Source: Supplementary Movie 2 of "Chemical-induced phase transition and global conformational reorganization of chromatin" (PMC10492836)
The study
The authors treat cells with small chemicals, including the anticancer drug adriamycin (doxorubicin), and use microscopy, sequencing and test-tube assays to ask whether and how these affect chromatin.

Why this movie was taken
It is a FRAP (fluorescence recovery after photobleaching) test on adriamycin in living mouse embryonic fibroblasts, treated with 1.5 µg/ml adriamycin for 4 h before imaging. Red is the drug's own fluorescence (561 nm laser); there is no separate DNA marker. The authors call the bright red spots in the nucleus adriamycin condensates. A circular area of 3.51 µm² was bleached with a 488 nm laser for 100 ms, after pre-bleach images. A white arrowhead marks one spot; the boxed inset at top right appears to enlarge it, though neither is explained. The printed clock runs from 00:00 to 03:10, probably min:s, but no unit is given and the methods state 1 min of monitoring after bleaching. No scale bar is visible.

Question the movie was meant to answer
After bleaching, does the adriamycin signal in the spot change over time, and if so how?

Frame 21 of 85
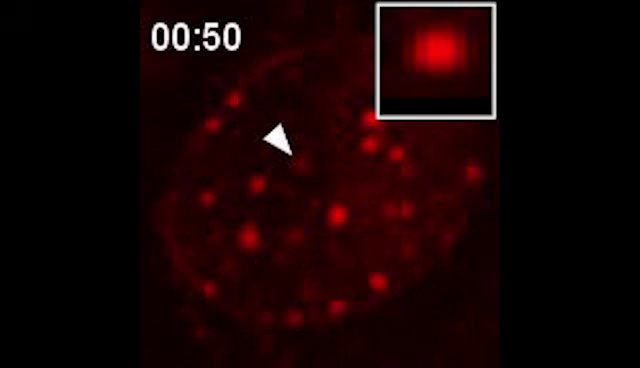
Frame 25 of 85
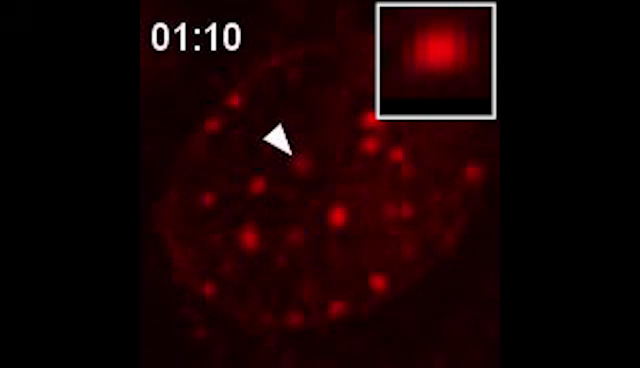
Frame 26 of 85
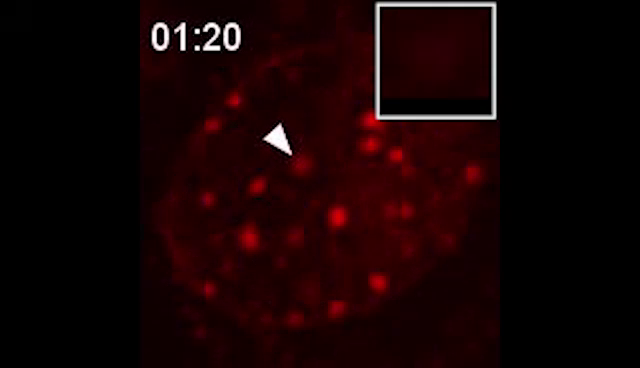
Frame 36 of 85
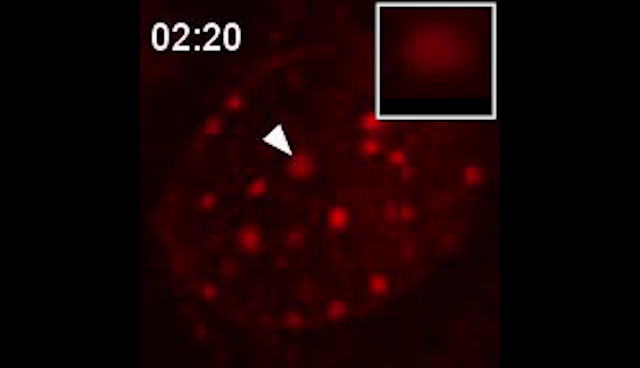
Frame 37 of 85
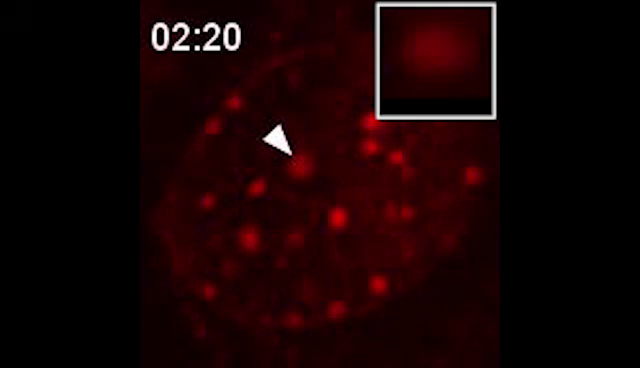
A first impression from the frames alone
The bleached focus refills as a wider, flatter body and does not regain its compact core. Seen: the compact pre-bleach spot returns as a broad, soft spot. Its core nearly levels at a little over half the original height while its outer zone keeps gaining, and neighbouring foci stay sharp. Inference: the pulse may have loosened the scaffold (adriamycin can generate reactive oxygen when illuminated), drug may bind outer sites first, or the core may hold bleached drug more tightly. Local tilt or a depth shift of this one focus is the main alternative. If the cause is physical, the FRAP pulse alters the structure it measures.

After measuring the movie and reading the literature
Bleached drug spot refills wider and flatter
In one of two filmed mouse cells, a bright nuclear spot of the anticancer drug doxorubicin that was bleached with a laser regained most or all of its light within about 100 clock seconds, but over a spot about 35% wider and half as bright at its centre, while most spots around it kept their width.

What could not be tested comes first: there is no z-stack, DNA marker or damage marker, and the only repeat, cell 2, does not show the effect. The widening is seen in 1 of 2 bleached spots; its cause is unknown.

Doxorubicin gathers in bright spots in mouse fibroblast nuclei. The movie bleaches one spot in each of two cells and watches the drug return. The first reader saw the spot in cell 1 come back broad and flat, and the pixels agree. Before bleaching its fitted sigma was 6.8 px and its amplitude about 202. The pulse left 18% of its integrated signal. About 100 clock seconds later amplitude was 54% of the start and sigma 9.0-9.4 px. A model-free half-width, taken away from the arrowhead, rose from 8.5 to 11.5 px. Fourteen unbleached spots in the same nucleus kept their width, 0.998 +/- 0.064.

The total signal largely came back: 94-103% by Gaussian fit, 79-88% without a model, 120% with another window. Unbleached spots measured without a model fell to about 84-95%. So the half-height peak is poor evidence for drug stuck in the core.

Two explanations are nearly level. In the first, the pulse loosened the chromatin and new drug filled the larger body. Doxorubicin absorbs at the bleaching wavelength and makes reactive oxygen in light, and dye-sensitised laser damage relaxes chromatin, less so when PARP is inhibited. In the second, this spot slipped out of focus. A blurred copy of the original spot describes the end well, and the spot did not follow the drift of most neighbours; with its position fixed, the rim excess is no longer on every side. Nearby spots stay sharp, which leans towards the first, about 38% against 35%.

Cell 2 widened by 11% in passing and ended within about 6% of its starting width. It was bleached less, but two spots cannot show a dose effect. In the paper's Fig. 2b one cell regains a compact bright core by eye, and the other stays softer and dimmer.

The paper plots intensity, not width. Reviewer Fig. R1 adds U2OS intensity curves, beside the authors' statement that adriamycin is phototoxic. Light-triggered chromatin relaxation is known, PMC12913851 being the nearest paper I opened; I found no report of it in FRAP of doxorubicin spots. This is a single case and a caution: check spot width and total signal beside peak recovery.

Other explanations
1. Recovery plus local loss of focus or tilt, about 35%. For: blurring the pre-bleach spot by 6.5-7 px fits frame 36 better than scaling alone (residual 6.5 against 9.6); most foci move about 3.5 px down but this one moves 1.5 px down and 2.3 px left; focus (249,237) also moved little and lost amplitude, 154 to 127. Against: foci 49 and 62 px away keep their width, and a confocal should lose signal from a spot leaving its plane (inference); but with the integral known only to 80-120% this argument is weak.
2. Transient uneven refilling, outer sites first, about 12%. For: cell 2 shows a small passing widening. Against: the spot-centred rim ends above its pre-bleach level and widening is still growing at the end.
3. Another focus drifting in or overlapping, about 8%. For: with a fixed centre the excess lies mainly to SW and NE. Against: fitted shape stays nearly round.
4. Codec, arrow ringing or gamma, about 5%. Against: arrow-free sector, inset and unbleached foci.
5. Bleached drug held in the core: the low peak alone does not establish it, since the integral returns to 80-120%.

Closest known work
Nearest opened: PMC12913851. Hoechst serves as sensitiser and reporter; laser micro-irradiation lowers Hoechst intensity and its variation in HeLa, impaired by talazoparib; it also cites expansion of photoactivated histone regions within seconds to minutes. Same: light on a DNA-bound dye, then local relaxation. Left as new, if real: a doxorubicin focus widening in a FRAP test with drug signal returning (1 of 2 foci, cause untested).
PMC9913797 (opened): doxorubicin as photosensitiser; no chromatin shape.
PMC5472794 (opened): Cas9 breaks decondense mouse chromocentres; no light.
PMC9458887 (opened): PARP1 enriched in mouse chromocentres; cites Strickfaden 2016 on laser-induced PAR-dependent decondensation, which (PMC4722458), like PMC2063727, could not be read.
PMC9110345 (opened): HMGB1 and H1 FRAP with doxorubicin; different question.
No paper on doxorubicin foci changing size in FRAP was found.

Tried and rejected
Whole-nucleus focus change: disfavoured, 14 unbleached foci keep their width. Arrow or codec artefact: disfavoured. Immobile core drug from the low peak: not established, integral back to 80-120%. My first null wrongly included the arrowed focus; redone in a check. My first reading that the excess lies on all sides holds only after re-centring, and that the integral is fully restored only by Gaussian fit; the model-free value is 79-88%. Blur modelling cannot tell defocus from expansion. Cell 2 does not repeat it.

